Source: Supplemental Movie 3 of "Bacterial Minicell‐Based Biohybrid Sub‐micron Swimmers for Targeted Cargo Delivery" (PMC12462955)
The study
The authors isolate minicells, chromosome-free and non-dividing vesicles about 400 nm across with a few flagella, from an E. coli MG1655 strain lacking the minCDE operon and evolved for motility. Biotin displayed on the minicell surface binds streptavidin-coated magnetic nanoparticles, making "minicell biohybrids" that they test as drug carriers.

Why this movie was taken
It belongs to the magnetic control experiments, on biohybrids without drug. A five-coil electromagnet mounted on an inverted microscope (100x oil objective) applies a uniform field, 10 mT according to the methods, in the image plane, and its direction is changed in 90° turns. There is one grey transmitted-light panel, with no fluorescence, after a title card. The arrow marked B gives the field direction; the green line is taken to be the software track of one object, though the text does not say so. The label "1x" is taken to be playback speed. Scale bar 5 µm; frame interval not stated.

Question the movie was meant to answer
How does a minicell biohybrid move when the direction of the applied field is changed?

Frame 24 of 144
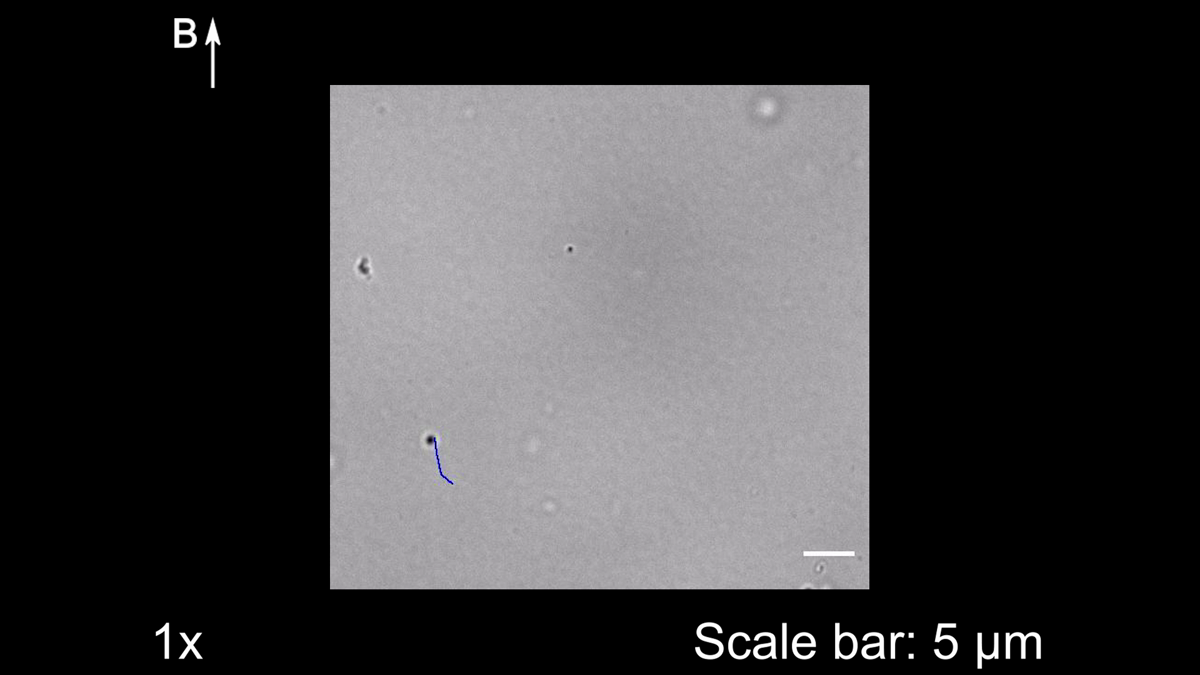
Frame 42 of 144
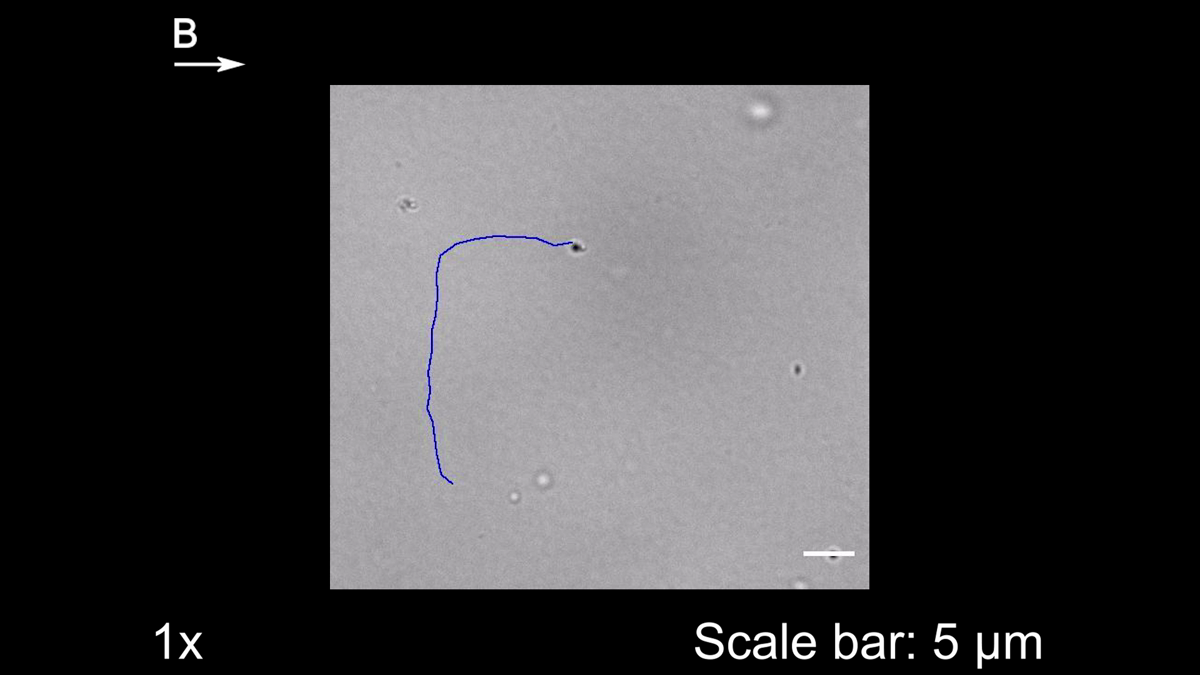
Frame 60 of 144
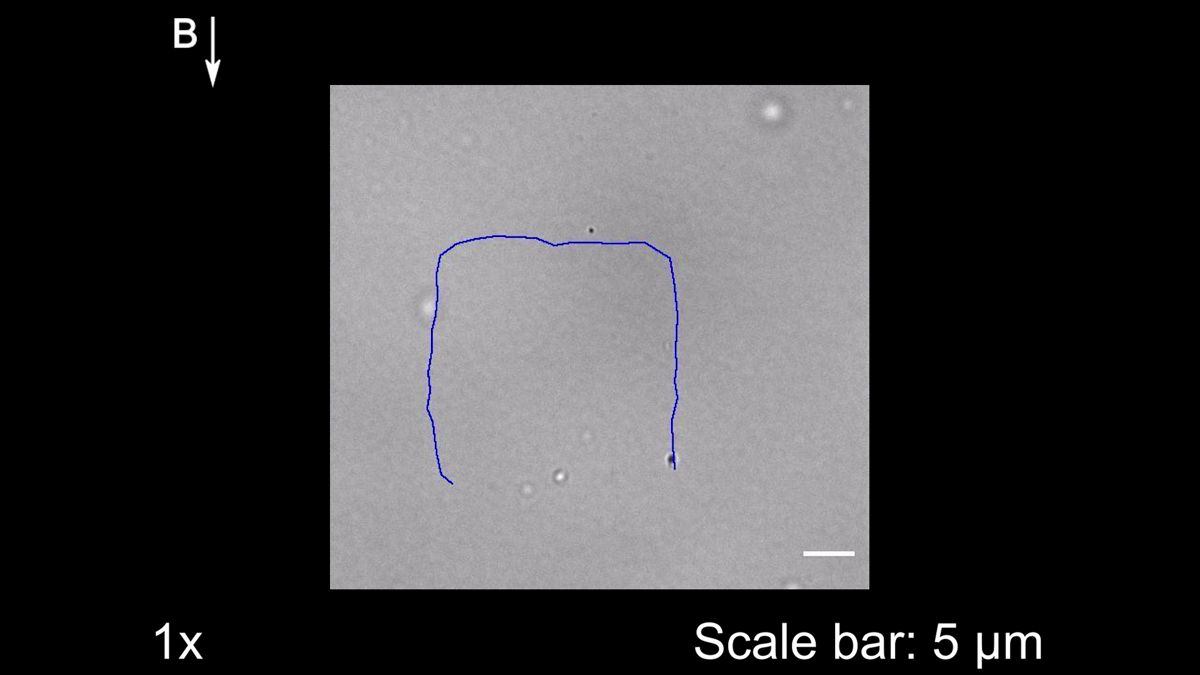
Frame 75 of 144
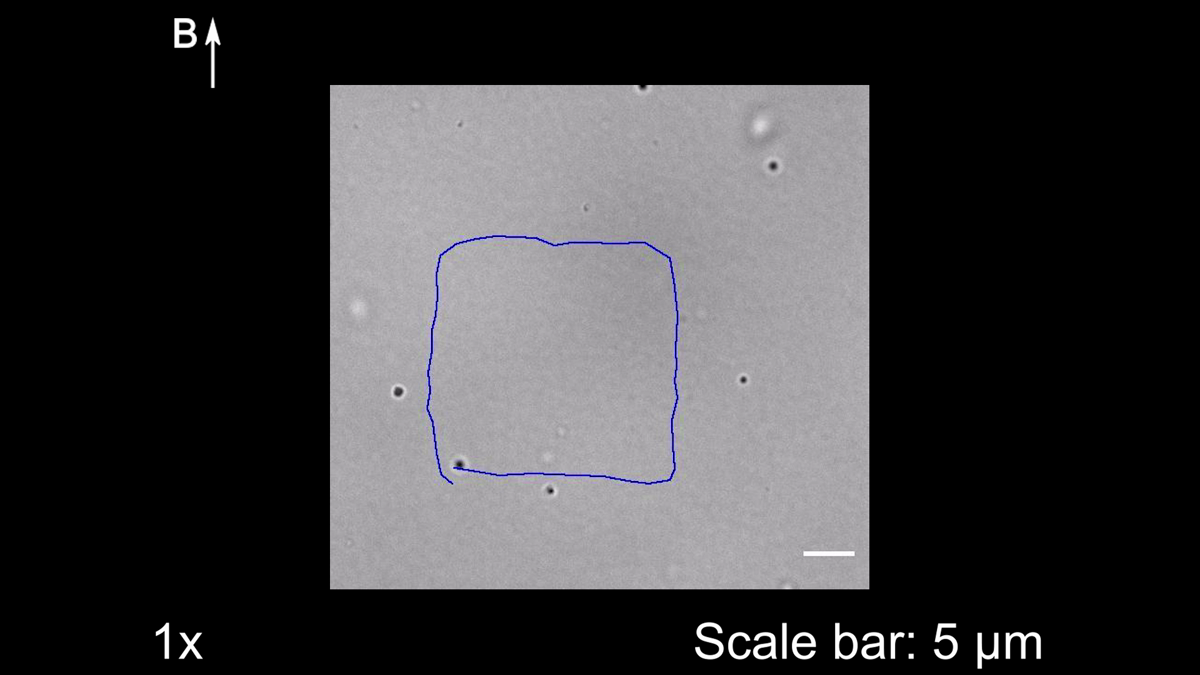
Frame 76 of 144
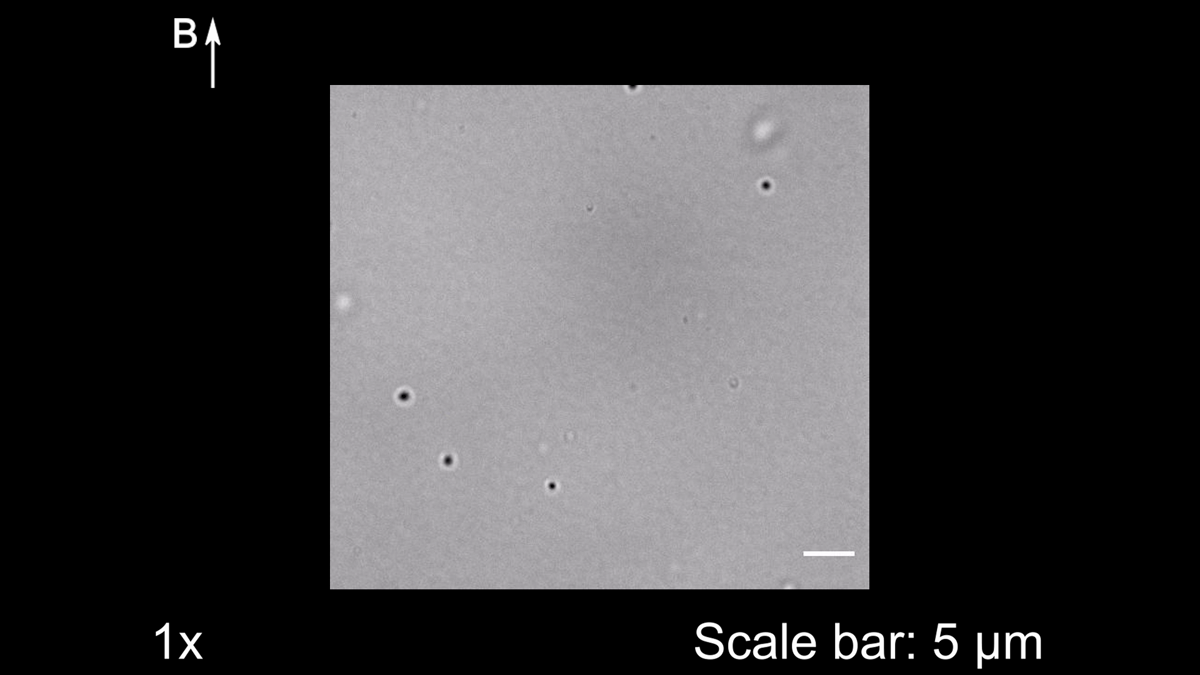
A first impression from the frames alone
The steered swimmer's heading is offset from the field mostly to one hand (clockwise). On the sampled frames, the deviation from the drawn field arrow has the same rotational sense on nearly every leg with a measurable offset. The body veers clockwise of the field on the legs of frames 24-32, 62-75, 76-86, 119-129 and 131-144, and only slightly or not at all on the others. A simple lag behind clockwise field turns would leave it counter-clockwise. The offset grows within legs, from about 2° to 12° on frames 119-128 and from about 2° to 16° on frames 131-144. My notes called this straying to either side. Known: swimming E. coli circle near a wall because body and flagella counter-rotate. Inference: a chiral hydrodynamic torque may be balanced against magnetic torque, so the offset would report their ratio. An off-axis moment should partly average out if the body spins about its axis. The main dull alternative is a small rotation between camera and coil axes, although one neighbour running with the field on frames 119-131 deviates slightly the other way. These are rough positions from one body.

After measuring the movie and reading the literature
Steered swimmer leans clockwise of field; neighbours mixed
The one steered minicell swimmer headed about 5° clockwise of the drawn field arrow on eight of nine straight runs, but its neighbours leaned both ways, so the movie cannot say whether this is a shared handedness, a property of that one body, or a small calibration error.

The deciding tests are missing. The movie has one steered body, only clockwise field turns, no coil-camera calibration and no height above glass, so the cause of the offset is untested.

What is seen is modest. I read the field arrow in every frame, tracked the dark bodies and fitted the heading on each straight leg after the turn. The steered minicell biohybrid is clockwise of the arrow on eight of nine legs, mean 5.2±1.4°. The authors' own drawn line agrees on the eight legs measured. Lag behind clockwise turns would give the opposite hand. Two upward legs, at 11° and 13°, carry much of the size; the six non-upward legs average 3.0±0.7°. With eight frames dropped, seven of eight legs stay clockwise but two are near zero. The claimed growth along a leg holds roughly on the two legs named, but not generally.

The neighbours give a split answer. Those going with the field lean counter-clockwise on five of seven body-legs, in frames where the steered body leans clockwise. Those going against the field lean clockwise of the field axis on seven of nine body-legs, with all five body means positive. A chiral torque, which ignores magnetic polarity, would predict one hand in both groups; so would a rotated camera. The against-field group fits, the with-field group does not. Part of the with-field offset could be slow turning, since in one neighbour it shrinks within a leg, but other offsets persist late. In Movies S2 and S5 the few tracked with-field swimmers deviate by 3-8° to either hand, and fast field-free bodies turn clockwise in five of eight, which is no evidence of a hand.

I favour body-specific magnetic misalignment, because offsets in the same frames range from -18° to about +49° of the field axis, but the moment was never measured, and simulations expect an inclined moment to give a helix rather than a steady lean. A coil-camera rotation of 3-5° could supply most of the steered body's bias. The reader's chiral balance remains possible at about one in five as the cause.

The paper says only that biohybrids respond precisely; I found no heading error in the passages, Fig. 3 or Fig. S8. In the nearest paper opened, magnetotactic headings were corrected for camera misalignment by fitting out a constant, usually under 0.5°. Chiral wall torque against an aligning torque is known for E. coli in shear. What is left as new is one uncalibrated body.

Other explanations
1. Chiral wall torque balanced by magnetic torque, the reader's inference (20%). For: steered body 8 of 9 legs and against-field neighbours 7 of 9 body-legs share one hand, as chirality independent of magnetic polarity predicts; fast field-free bodies turn clockwise net in 5 of 8 (S2, 10 px/frame or more: +77, +26, +21, -9, -3°; S5, 12 or more: +12, +30, -16°); the near-zero leg is the one where the body lost focus (contrast 26 against 98-121), one case. Against: with-field neighbours counter-clockwise on 5 of 7 body-legs, some persisting late; offset does not track contrast (rho 0.32, p=0.41, n=9); 5 of 8 is no evidence of a hand; wall distance unknown.
2. Coil-camera or arrow misalignment of 3-5° (20%). For: six non-up legs average 3.0±0.7°, and it too gives one sign for both polarities. Against: cannot alone give -12 to -18° or +20 to +49° neighbours, nor +11 and +13° on two up legs.
3. Chance or selection in one body (10%).
4. Lag after the turn (under 2% for the steered body): gives the opposite hand.
5. Uniform flow or stage drift as sole cause (under 5%): fitted drift terms 3.5±1.6° right and 1.3±1.8° up leave the constant.
6. Field gradient pull: not testable.

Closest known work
Nearest: PMC3861366 (passages read), AMB-1 near glass in constant fields: signed heading relative to the field with a constant offset fitted out to remove camera misalignment; bias under 0.5° except at 0 and 0.3 mT. Differs: magnetosome-bearing bacteria, population fit. Left as new: only the signed per-leg offset of one steered minicell biohybrid, uncalibrated.
PMC7987682 (passages read): simulated bacterium with inclined moment; predicts a helix about the field, small inclinations minor.
PMC6668461 (passages read): E. coli near walls in shear, clockwise wall torque against an aligning torque gives a rightward bias; flow instead of magnetism.
PMC9365388 (passages read): wall torque against magnetic torque in micro-traps; side walls.
PMC9286503 (passages read): same group's magnetic E. coli; no heading offset in passages found.
PMC12203475 (passages read): motile minicell biohybrids; no magnetic steering experiment in passages found.

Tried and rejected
Lag as cause in the steered body: rejected by dropping 3, 4 or 5 frames; at 8 frames the sign holds on 7 of 8 legs but two are near zero. Uniform drift as sole cause: rejected by fit. One shared misalignment as the whole story: rejected by same-frame neighbours. General growth within legs: mixed. Focus dependence: no correlation, n=9. Debris as flow tracer: unusable, dominated by shape and focus change. My first draft said neighbours lacked a common hand; separating with-field from against-field swimmers showed a clockwise majority in the latter, so I lowered my confidence. Neighbour selection was by hand after tracking, weak-contrast tracks left out; identities across focus changes are partly ambiguous, above all for the long-linked neighbour whose 'right' leg changes polarity with the window used.

